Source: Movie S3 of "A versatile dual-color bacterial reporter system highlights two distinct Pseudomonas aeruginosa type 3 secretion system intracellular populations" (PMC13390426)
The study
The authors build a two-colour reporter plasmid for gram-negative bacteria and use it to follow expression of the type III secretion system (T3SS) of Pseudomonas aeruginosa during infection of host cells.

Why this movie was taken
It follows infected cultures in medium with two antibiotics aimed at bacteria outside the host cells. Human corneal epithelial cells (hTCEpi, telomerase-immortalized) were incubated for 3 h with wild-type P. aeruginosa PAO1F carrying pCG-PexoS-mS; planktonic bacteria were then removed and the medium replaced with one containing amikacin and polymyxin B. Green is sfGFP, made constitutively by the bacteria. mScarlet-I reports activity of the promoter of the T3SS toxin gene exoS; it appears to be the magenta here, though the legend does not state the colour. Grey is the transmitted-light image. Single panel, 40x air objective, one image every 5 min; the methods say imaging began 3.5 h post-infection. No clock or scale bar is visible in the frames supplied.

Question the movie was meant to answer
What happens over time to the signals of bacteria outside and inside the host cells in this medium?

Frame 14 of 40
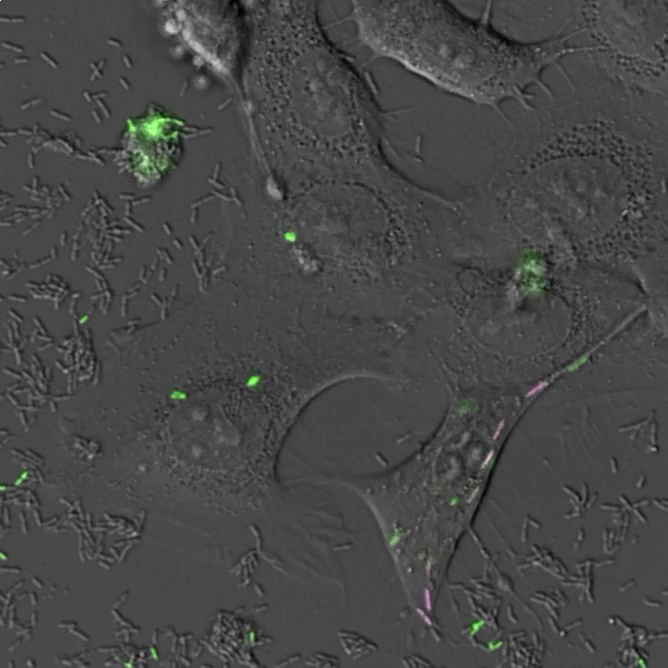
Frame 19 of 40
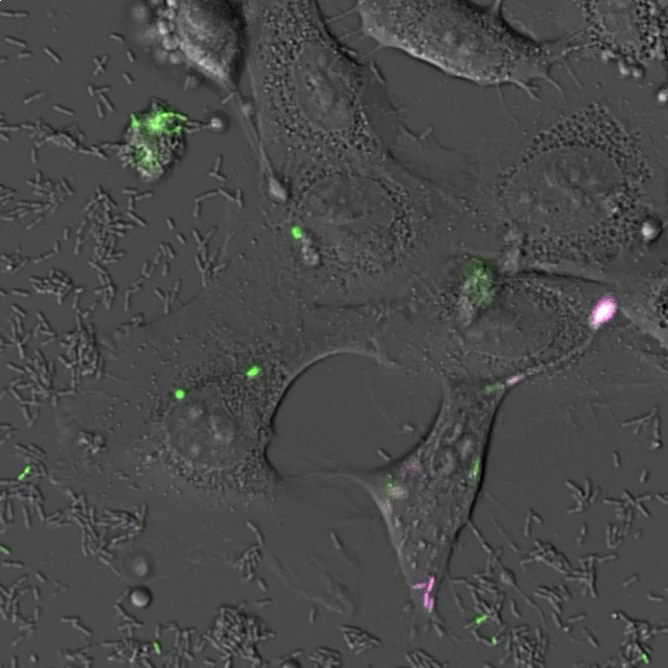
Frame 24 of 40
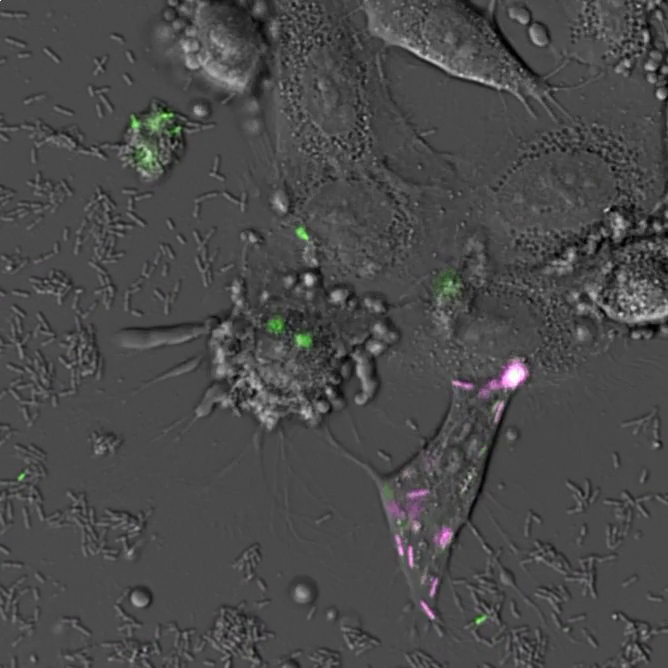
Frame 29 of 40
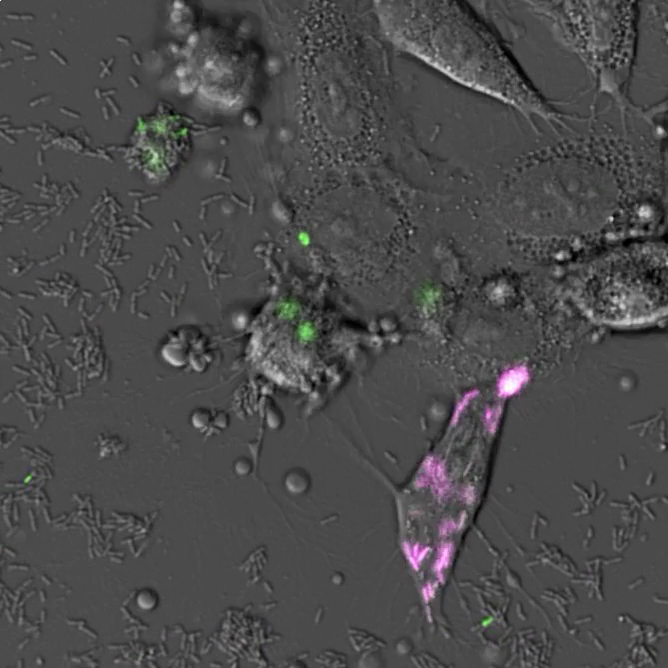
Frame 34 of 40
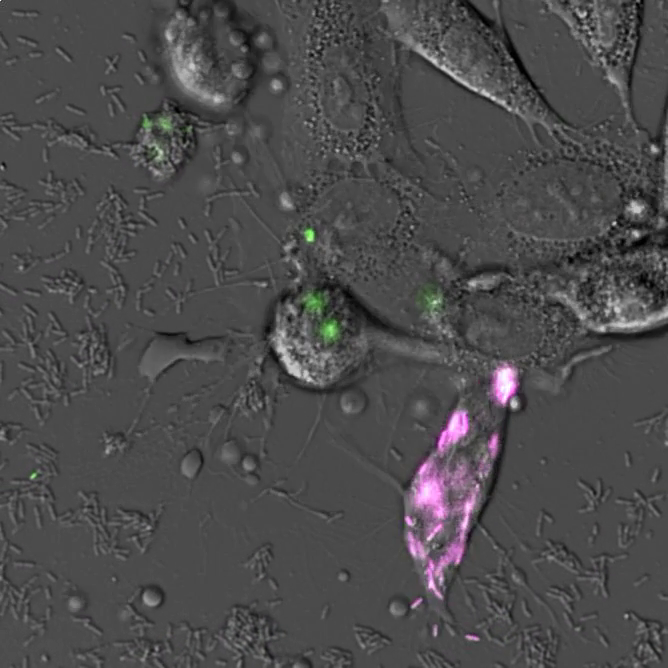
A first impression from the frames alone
ExoS-on bacteria jam into the end of a host process, stay packed for over an hour, then are released as the host shortens. Frames: mScarlet-I rods enter the thin process in single file (14-16), and within about 10 min its end becomes a dense bulb bright in both reporters (17-19). The process loses its anchorage and is reeled in by 21. The bulb then stays a compact, nearly fixed mass through about 34, while rods in the cell body reposition and their total signal rises. It opens into the upper body at 35-38. Inference: a dead-end process may trap motile cytosolic bacteria, as it is easy to enter and too narrow to turn in, and the load or local ExoS may release the adhesion at the tip. The bulb gains little signal while the body gains a lot, which could mean crowding limits growth or reporter synthesis, though display saturation could hide a gain. I know of no description of this trap, load, detach and release sequence, but one cell cannot separate cause from ordinary tail retraction.

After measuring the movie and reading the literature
Bacteria crowd a cell's tail as it retracts
In one infected corneal cell, bacteria gathered in the swollen end of a long thin tail and stayed clumped for over an hour after the tail was pulled in, but there is no good evidence that the tail traps them or that they cause it to let go.

What cannot be tested comes first: these movies hold one reel-in of a loaded tail, no matched bacteria-free tail reeled in from its tip, no adhesion marker and no mutants in this cell type. Cause is therefore open, and the first reader's trap-and-release account is unsupported.

What is seen is a long thin tail on a corneal cell that exoS-on rods enter in file at frames 14-17, reaching its tip at 16; a bright bulb forms at 17-19. After drift correction the bulb travels about 96 px inward between 19 and 21. It then stays a compact knob on the cell's corner, creeping another 43 px by frame 35, and merges with the body at 35-37. The bulb was on an extended process for only 10-15 minutes.

The trap is weakened by a rod in the same shaft that moved out, back and out again (identity inferred) and by rod chains at the bulb's neck.

Release by the bacteria is confounded. Brightening overlaps inward tip movement, the shaft bows, and the cell at the tip begins to round up. One other process carries a terminal knob with no bacterial colour in 8 of 8 sampled frames while its cell body pulls away, so knobs form without visible bacteria. A cell with T3SS-off bacteria collapses too. Of three packed ends measured in two cells, one was reeled in quickly; the right end in Movie S2 kept its place for about 150 minutes.

Some measurements run the other way. Rods reached the tip 15-20 minutes before the fast retraction. The empty knob stayed attached while the loaded tip let go, one against one. Toxins from outside may already have acted on every cell.

Displayed growth differs: from 21 to 35, bulb green rises 1.2-fold and body green 12.6-fold, with little green saturation. A fixed disc, outflow and an unknown display curve prevent a claim of limited growth, and the left end region in Movie S2 brightened strongly.

Packing in narrow ends is the part that repeats: three ends, two cells, two movies, picked because packing was visible. Effector-null bacteria in HeLa cells show no bulb, but strain and cell type both differ.

The source paper prints the bulb in Fig. 7C and packed ends in Fig. 7B without comment. The nearest opened paper, PMC6703432, shows pilus-driven spreading in these cells. The likeliest reading is that motility and growth meeting ordinary tail retraction: a new case of a known kind, of modest interest.

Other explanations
1. Dead-end trap (about 10%). For: clump persists from 18 to about 35; 2 ends in one S2 cell also pack. Against: a rod in the same shaft went out, back and out (identity inferred, 1 rod); chains at the bulb neck; pilus-driven rods can reverse without turning (established knowledge). Needed test: second-scale tracking; cannot be run.

2. Bacterial load or local ExoS releases the tip (about 10%). For: arrival precedes fast retraction by 15-20 min; the empty knob stayed attached; ExoS and ExoT disrupt actin and focal-adhesion proteins (background in PMC13367040). Against: neighbour contraction at the same time; fast reel-in in only 1 of 3 packed ends; a cell with T3SS-off bacteria also shrinks. Toxins delivered earlier from outside could act on all cells, so this speaks against a local cause only.

3. Membrane bleb niche or vacuole (about 4%). For: compact and rounded. Against: continuous with the shaft at 17-20 and opens into the body. No z-stack or membrane marker, so not tested.

4. Pure artefact (about 1%): unlikely after drift correction and the duplicate check.

Add-on, not exclusive: crowding limits growth in the bulb. For: green rose 1.2x against 12.6x in the body with little green saturation. Against: fixed disc, outflow, unknown display curve; and S2's left end region rose from 11k to 192k in 14 intervals, so packed ends do not generally stay flat, although that box includes nearby body.

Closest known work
Nearest: PMC6703432 (opened in part): type IV pili drive T3SS-on P. aeruginosa through the cytosol of the same hTCEpi cells; pilus mutants form stationary expanding aggregates. Same: cells, reporter promoter class, cytosolic spreading. Differs: wild type is described as dispersing; no packing in a tail or retraction in the passages read. Left as new: collection of wild-type exoS-on rods in narrow host ends (3 ends, 2 cells), and one retraction with a loaded end.
PMC8853526 (opened in passages): ExoS delays lytic death and supports spread and replication, including 5-min imaging; no tail collection in passages read.
PMC9765609 (opened in passages): cytosol, bleb and vacuole niches; no process-end niche in passages read.
PMC13367040 (opened in passages): ExoS and ExoT contributions; HeLa rounding falls when effector delivery is suppressed. A general reason for host shrinkage.
PMC4447348 (abstract only): ExoT disrupts focal adhesions.

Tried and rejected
Phase correlation with a normalization option failed; template matching used. First segmentation merged bulb and body and was replaced by a fixed disc, which cannot follow a growing clump. Rod counts in the bulb were not attempted, its centre being saturated. Red-excess control gave 0 in frames 3 and 5, before mScarlet rods are visible, while the same measure found later rods. The knob control gave zero colour excess in 8 of 8 frames, though its box missed part of the knob in frame 1; the picture shows no colour there either. Movie S2 has 73 distinct images among 182; times assume 5 min each. An earlier eye estimate of 3 h for the S2 right end was narrowed to the measured 150 min; earlier values in that box may include other rods. Saturation alone as the cause of the flat bulb signal was rejected because green is little saturated. Searches found no direct match in open-access titles and abstracts.

